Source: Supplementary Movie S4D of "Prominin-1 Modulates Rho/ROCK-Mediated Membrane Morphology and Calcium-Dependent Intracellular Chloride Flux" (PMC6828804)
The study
The authors examine the pentaspan membrane protein Prominin-1 (Prom1/CD133) in cultured cells, asking how it relates to cell shape and to chloride ions inside the cell. They use overexpression, truncated proteins, inhibitors and cells from Prom1 knockout mice.

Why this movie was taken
It belongs to a rescue experiment. Mouse embryonic fibroblasts from Prom1 knockout embryos were transfected with YFP-tagged full-length Prom1 and loaded with the chloride indicator MQAE, which chloride quenches (brighter means less chloride). The calcium ionophore A23187 (5 µM) was added to raise intracellular calcium. This file should be the MQAE channel, shown in green; the YFP channel, used to identify transfected cells, is a separate movie (S4C). No label here marks which cells are transfected. Confocal, single panel, 16 frames; the paper describes 1 min intervals up to 15 min after ionophore (time 0), but no clock is printed. Scale bar 10 µm.

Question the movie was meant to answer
Does MQAE brightness change in these cells after the ionophore, and if so when and by how much?

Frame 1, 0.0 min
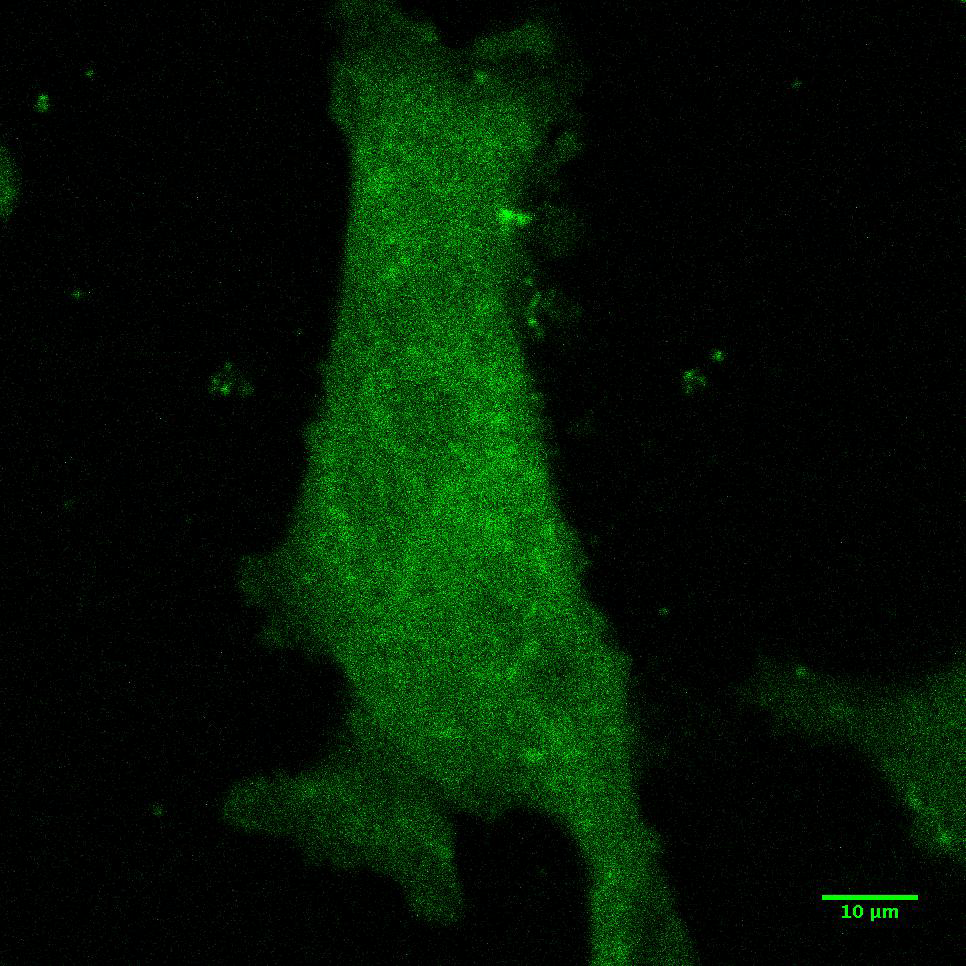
Mouse embryonic fibroblasts lacking their own Prom1 are being asked whether returned Prom1-YFP restores a chloride response to calcium. Fibroblasts generally hold cytosolic chloride above electrochemical equilibrium, using importers such as NKCC1 and anion exchangers, so opening an anion channel can let chloride leave. A23187 carries calcium across membranes, bypassing receptors, and could open calcium-activated channels such as the TMEM16 family; how Prom1 might act on such a pathway is a guess here. Chloride quenches MQAE by collision, so net efflux should brighten the cell and influx should dim it. That reading assumes this file is the MQAE channel, which is doubtful: sister files listed as MQAE and displayed like this one show a lone GFP-like cell and a reticular, perinuclear membrane pattern, so this could be the Prom1-YFP channel. The diffuse fill here argues the other way, since tagged Prom1 in HeLa cells sits at the plasma membrane (PMC11405016).

At the start, the central fibroblast is well spread, with broad thin protrusions at one end (called the front here for convenience), a fork and a process at the other, and small projections along its flanks, including a dim rounded swelling near the front. The section lies low, taking in thin lamellae and material on the substrate, so the faint nuclear shadow does not tell whether label enters the nucleus. Thin lamellae are dimmer, probably because they hold less labelled volume. The neighbour at the edge is dimmer, which thickness or loading could explain as well as chloride. This is the baseline.

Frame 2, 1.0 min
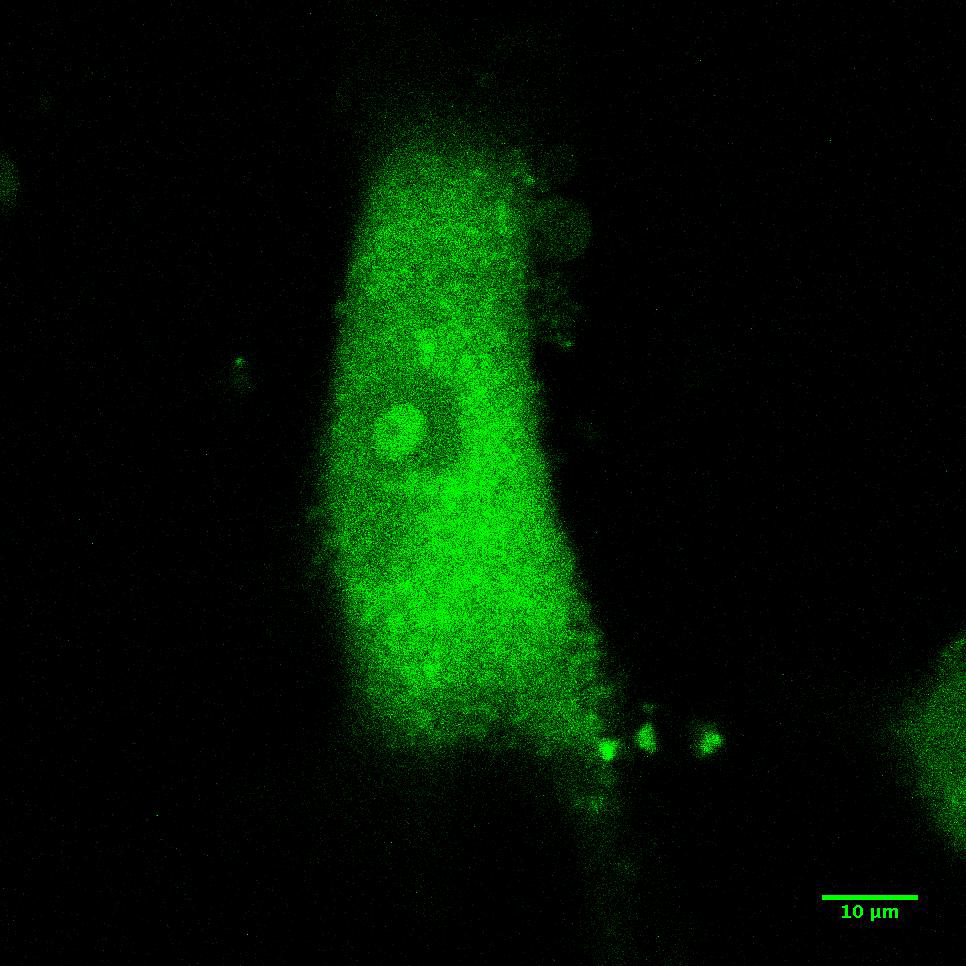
The central fibroblast's body gives about 1.8 times the signal behind the nucleus one minute after ionophore, as chloride efflux would predict if this is MQAE, but the optical section now passes higher through the cells, so the rise cannot yet be credited to chloride. The thin lamellae and trailing process nearly vanish in this cell, as does the neighbour's process, and material lying on the substrate dims with them, which points to a focal shift more than to retraction. A thicker, label-rich layer would brighten without any ion movement. The neighbour's body rises only by about a quarter. Calcium-driven actomyosin contraction could also thicken the body, but is not separable here.

A round body about as bright as cytoplasm now sits inside a darker zone, probably a nucleolus within the nucleus, though a pocket of cytoplasm could look similar. The swelling on the front flank appears as a sharp, evenly filled sphere about 6–7 µm across. It resembles a bleb, but was already faintly there at baseline, so it has probably just been cut nearer its middle. Two or three compact bright bodies appear beside the base of the trailing process; they probably lie above the previous section, as vesicles or attached debris, rather than having just been released.

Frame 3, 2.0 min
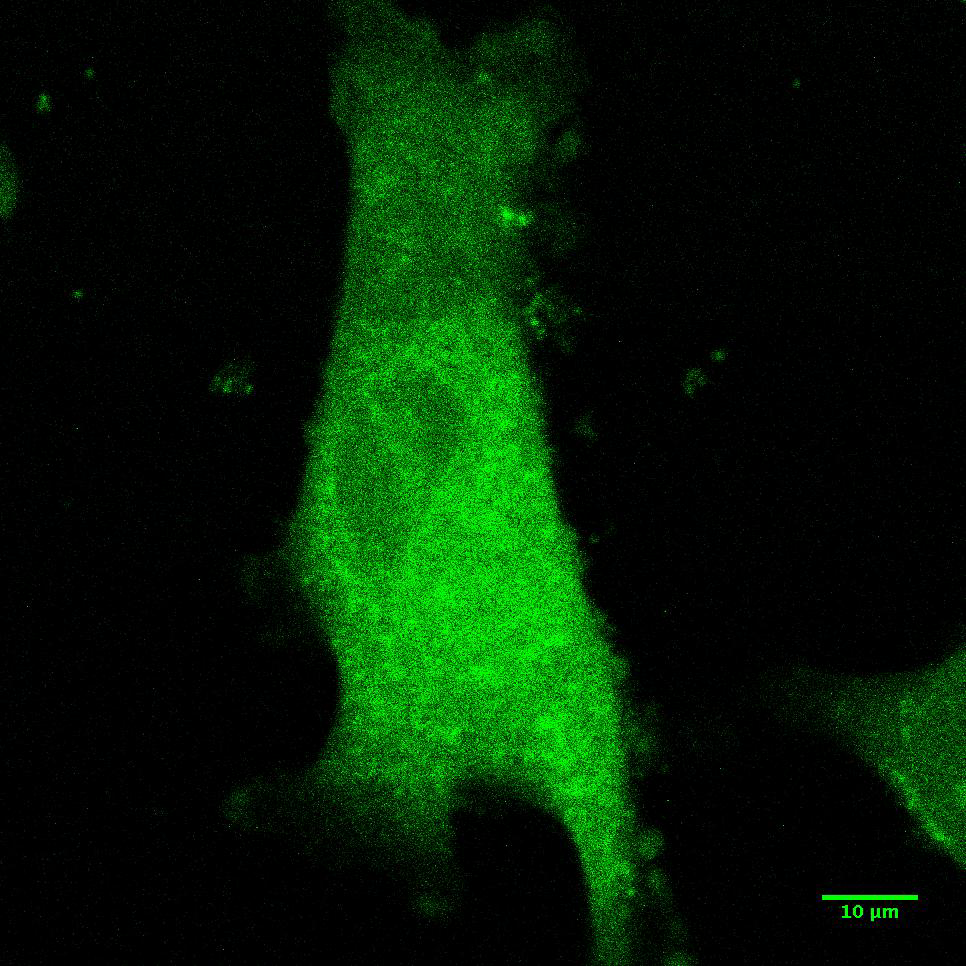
The fibroblast shows no sign of lower chloride where the same section can be compared: its front, cut low again as at baseline, gives a signal within about 5% of that at 0 min. Part-way through this scan the section jumps to a higher level, and the body beyond that line, around and behind the nucleus, is 1.4–2 times brighter than at baseline. The abrupt step in one continuous cytoplasm marks a change of optical plane, not a chloride boundary, because small ions and dye would even out along the cell within seconds. If the signal is MQAE, the matched front argues against a large chloride loss by two minutes, although dye loss could offset a smaller one. The neighbour's body lies beyond the jump, so its gain of about two-thirds over baseline is not a matched comparison.

The cell is still well spread, with its broad front, forked rear and trailing process in place, so the calcium rise expected from A23187 has not caused wholesale retraction. The nucleus now shows two darker lobes with a narrow bright line between them, and the round body is faint in this plane.

Small rounded swellings line the trailing process, while the large one near the front is dim again as the low section passes through that part. They could be blebs pushed out by cortical contraction and cytoplasmic pressure, but the change of plane alone could reveal one set and hide the other.

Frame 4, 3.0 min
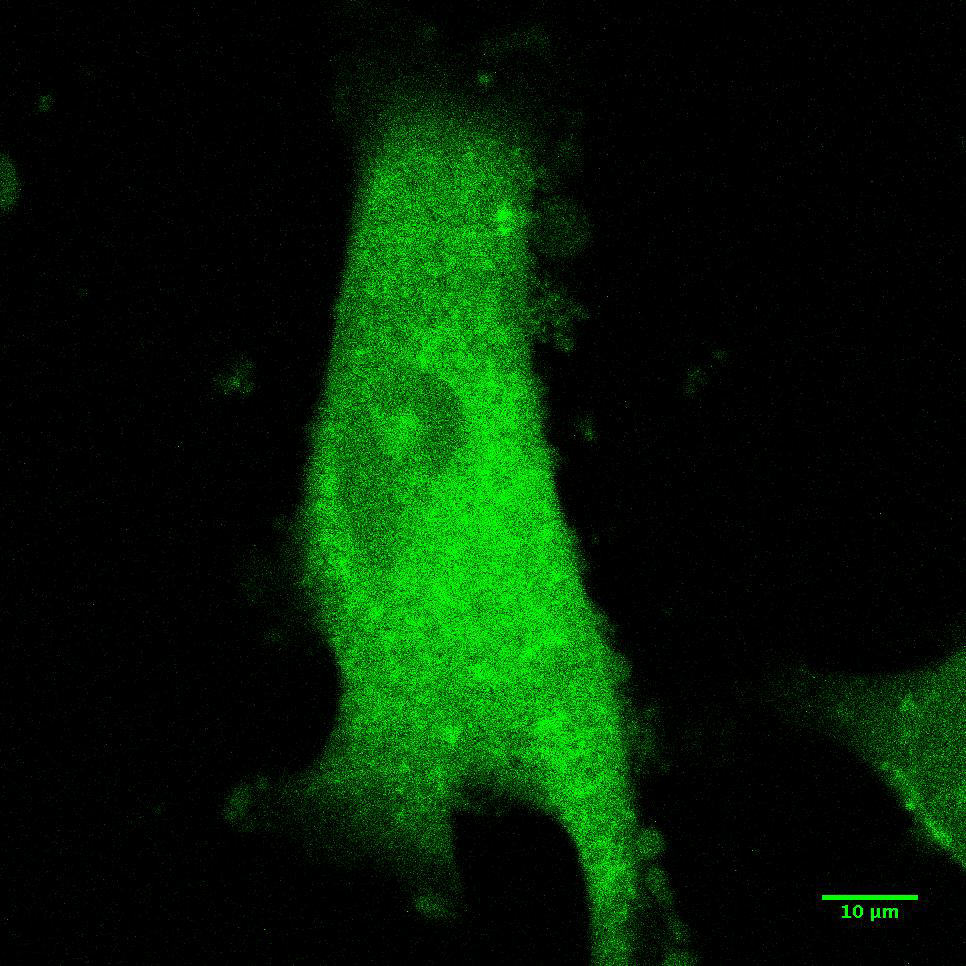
The fibroblast shows no clear new chloride response in this minute. Its front, cut low a minute earlier, is now cut at the same higher level as the body: the thin lamella falls to less than half its signal with a soft edge, while the thicker cytoplasm just ahead of the nucleus rises by about half. Opposite changes in thin and thick parts of one cytoplasm fit the change of plane, although some chloride efflux could be hidden in the gain. The cytoplasm behind the nucleus, already cut high at two minutes, rises only about 7%, and the neighbour's body holds nearly steady.

The cell keeps its forked rear and trailing process, so general contraction still looks unlikely, though slight withdrawal of the front cannot be excluded. The round body returns inside the front part of the nucleus, beside the line between the lobes.

The large swelling on the front flank is sharp again, with the size and place it had at one minute, supporting a lasting structure that is clear only at this height. The swellings along the trailing process also persist. In other cells, a bleb retracts over about 1–2 min (PMC4632591), so these may be stalled blebs or stable protrusions.

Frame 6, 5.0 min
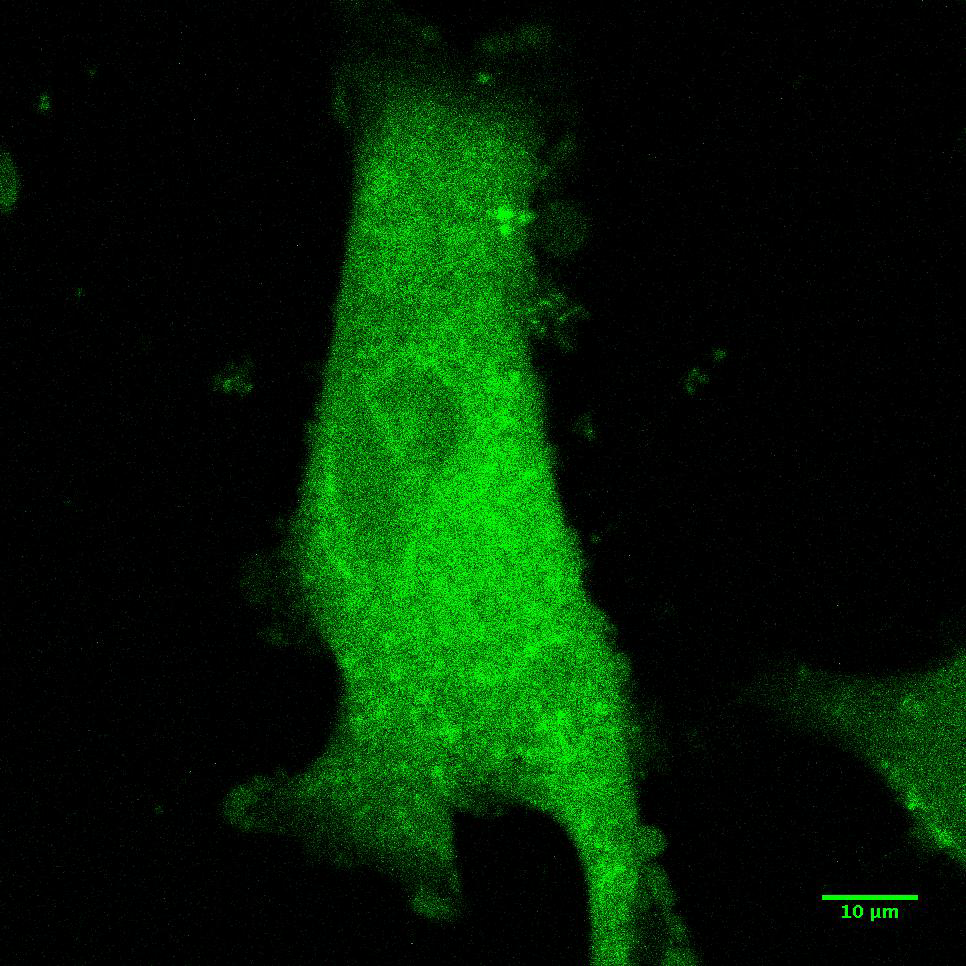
The fibroblast still gives no clear sign of chloride efflux between three and five minutes. Its cytoplasm behind the nucleus loses about 5% of its signal, while the front lamella, the rear fork and the neighbour's process each gain more than half and material on the substrate sharpens. Chloride entry could dim the body, as could bleaching or dye leakage, but thin regions gaining as the thick body fades better fits a slight lowering of the section. Puncta toward the rear stand out more, probably organelles near the lower surface.

The nucleus shows two dark lobes divided by a narrow bright line, with the round body lying beside that line inside the front lobe. These are two structures: the line is plausibly a cytoplasm-filled fold of the nuclear envelope, running toward the cytoplasm at the lobes' rear junction, and the round body is probably a nucleolus.

The cell keeps its outline, so sustained ionophore exposure has not caused gross contraction or obvious swelling. The large front-flank swelling and those along the trailing process persist through every minute, favouring stalled blebs or stable protrusions over cycling ones.

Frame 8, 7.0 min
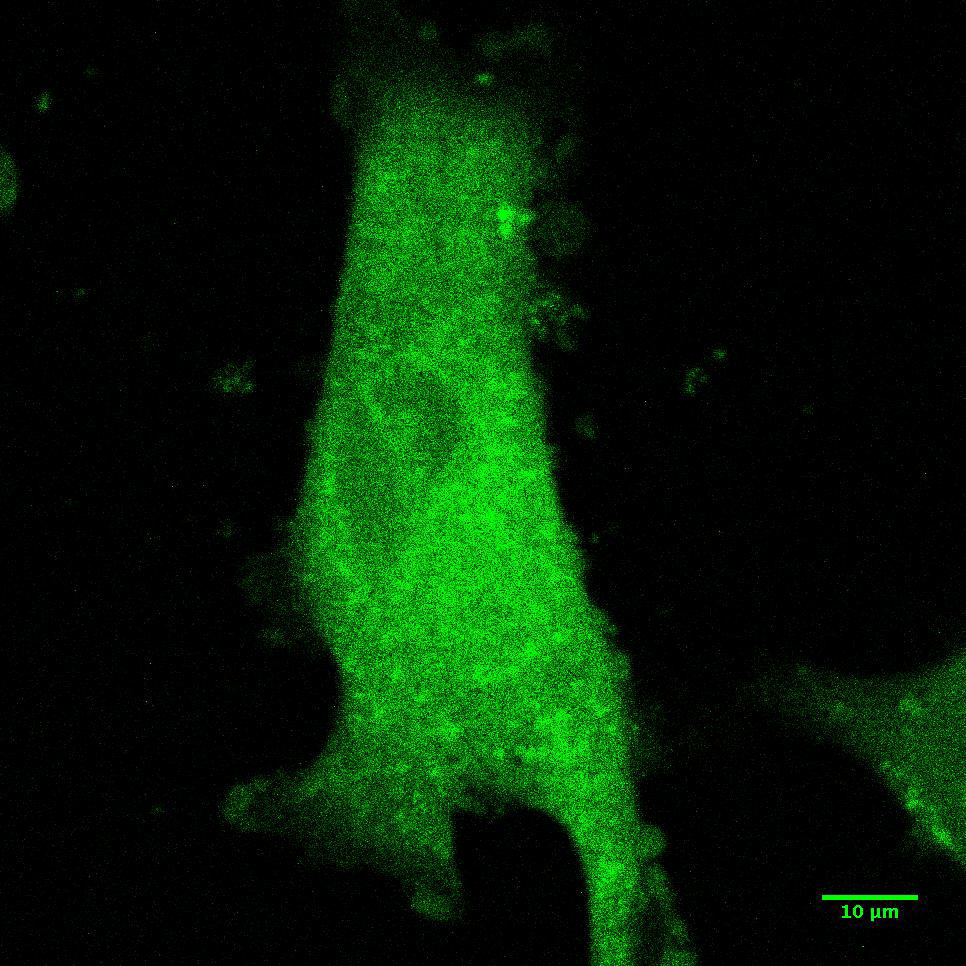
The fibroblast holds a near-steady state from five to seven minutes, with no sustained rise that would report net chloride loss if this is MQAE. Its cytoplasm beside and behind the nucleus stays strongest, while the front and rear fork dim slightly at most. The neighbour also changes little, so there is no clear difference between the two cells. Steady MQAE would not prove that anion channels are closed: chloride near equilibrium, or efflux balanced by uptake, would look the same, and a small efflux could be masked by bleaching or dye leakage.

The nucleus keeps both lobes, the line between them and the round body at nearly the same contrast, so the section is almost steady too. Their fixed shape fits a standing fold beside a nucleolus.

The cell keeps its forked rear and trailing process, and the large front-flank swelling stays a dim, evenly filled sphere that does not grow. Its persistence still favours a stalled bleb or stable protrusion, and the intact, filled body argues against gross membrane rupture.

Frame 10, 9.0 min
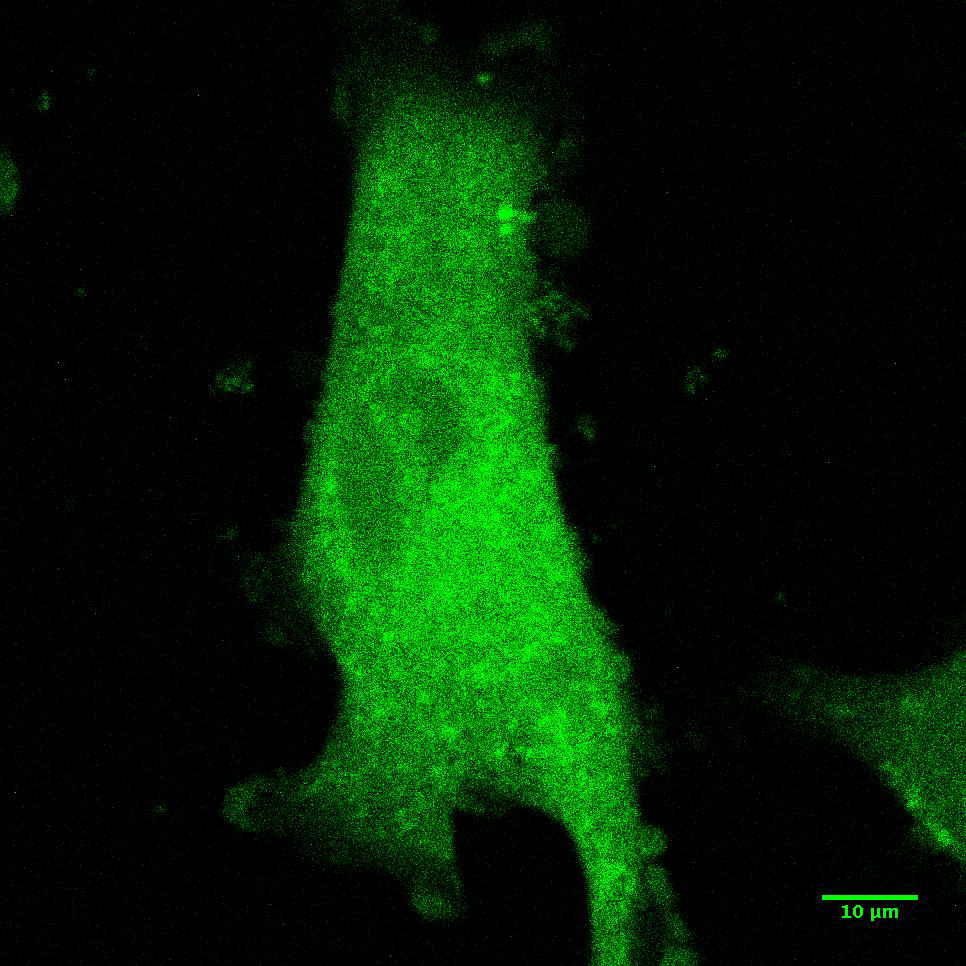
The fibroblast remains in the same near-steady state from seven to nine minutes, with no sustained rise to report net chloride loss. Its cytoplasm beside and behind the nucleus looks marginally stronger at nine minutes, by about 2%, while the front lamella, rear fork and the neighbour's process soften by about 5%. A small rise of the section explains such opposite changes better than chloride leaving the whole cell. Any response in this interval is either small or balanced by chloride uptake, dye loss or bleaching.

The nucleus keeps its two darker lobes, the line and the round body in the same places and at the same contrast, which supports lasting nuclear features rather than a rearrangement driven by calcium.

The cell outline, the large front-flank swelling and those along the trailing process hold their shape, so there is still no visible contraction or active blebbing.

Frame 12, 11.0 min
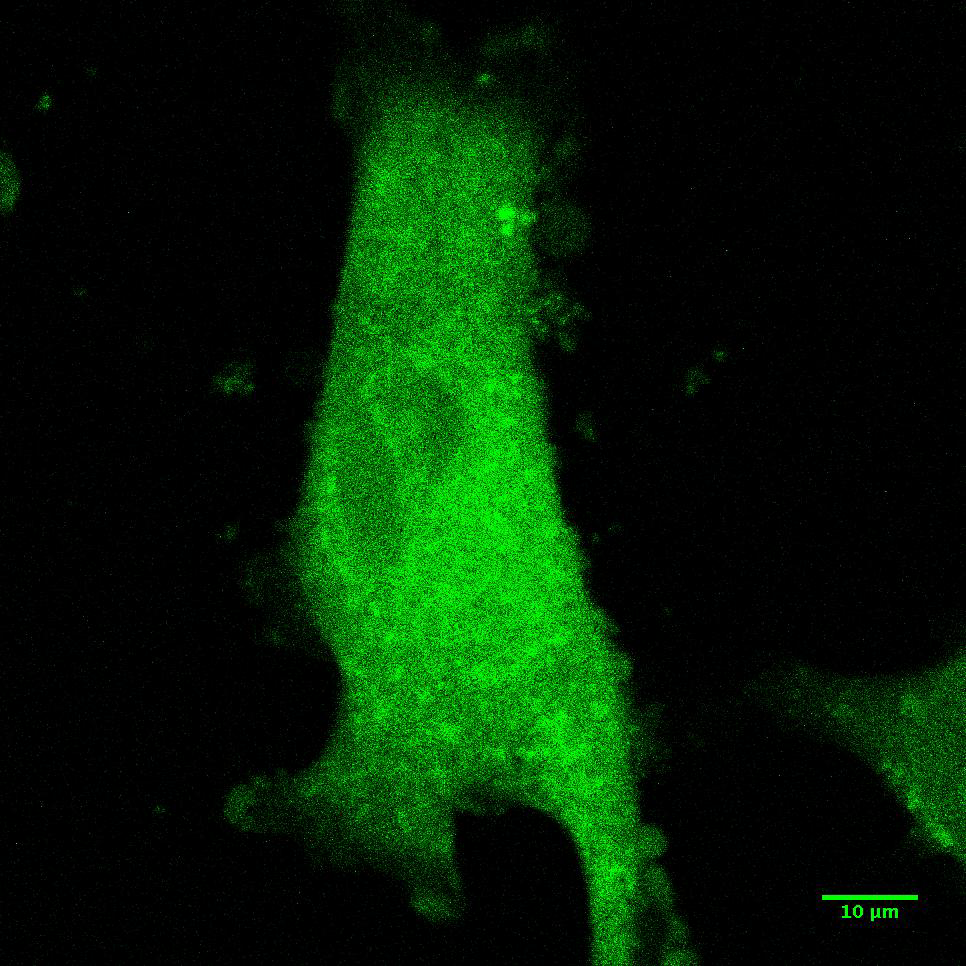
The fibroblast stays in its near-steady state from nine to eleven minutes, with no sustained rise to report net chloride loss. The cytoplasm behind the nucleus is as strong at eleven minutes as at nine, and the neighbour holds steady too.

Timing adds something here: in other cells, ionophore-driven calcium rises and calcium-activated chloride channels usually act within seconds to a few minutes. Any such response was therefore most likely in the first minutes, yet the front, seen in the same section at zero and two minutes, had not brightened. If this is MQAE, that early match and the later plateau together argue against a large efflux, early or slow, but a small or briefly reversed one could have been missed between frames.

The nuclear lobes, the line between them, the outline, forked rear and rounded flank swellings all keep their shape and contrast, so the cell still shows no visible contraction, overall swelling or active blebbing.

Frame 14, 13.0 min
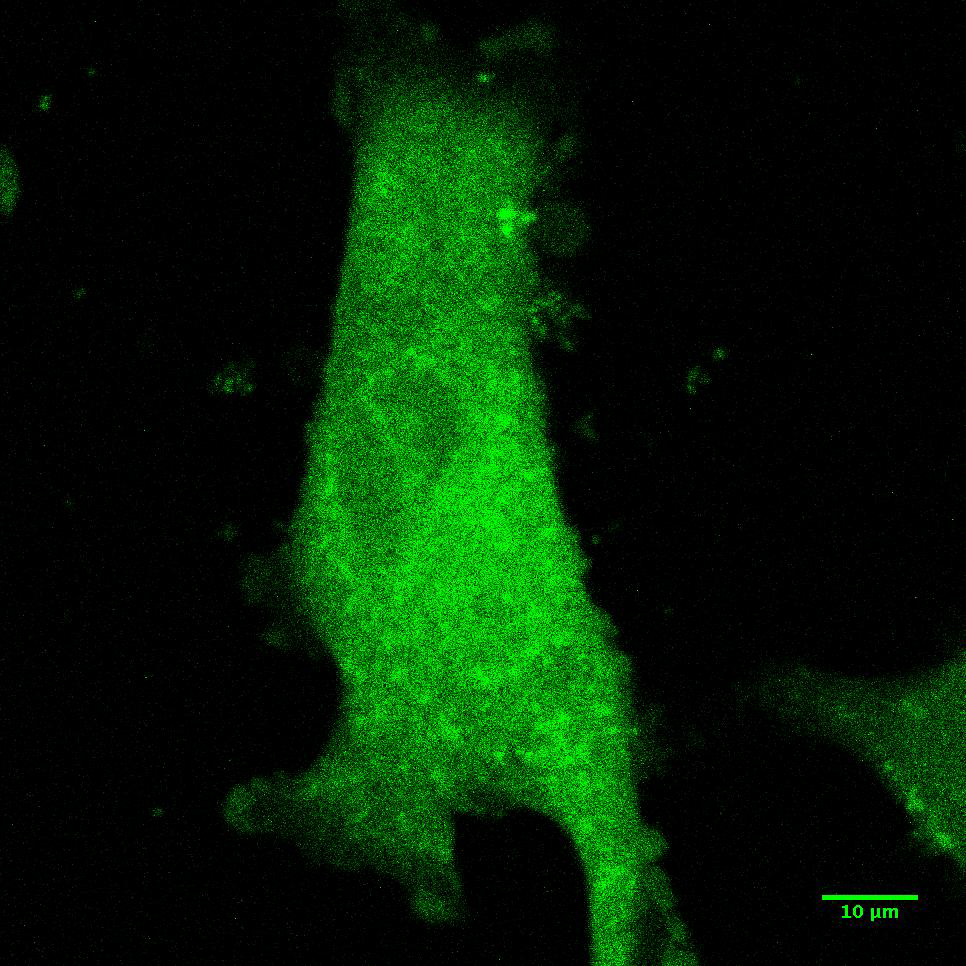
The fibroblast still shows no net chloride loss between eleven and thirteen minutes. The cytoplasm behind the nucleus loses about 4% of its signal, the opposite of what efflux should produce in MQAE. The neighbour's body looks marginally dimmer too, so bleaching or dye leakage could contribute, though slow chloride re-entry cannot be excluded.

Over the same two minutes the front lamella, the rear fork, the neighbour's thin process and the faint rounded projections on the flank behind the nucleus all become brighter by about a tenth to a quarter. Thin parts gaining while the thick body fades fits a small lowering of the section, rather than new blebbing or a change in chloride. The nuclear lobes and the line between them keep their contrast.

The cell holds its outline, forked rear and large front-flank swelling, so it remains attached and filled, without visible contraction or overall swelling, despite prolonged ionophore exposure.

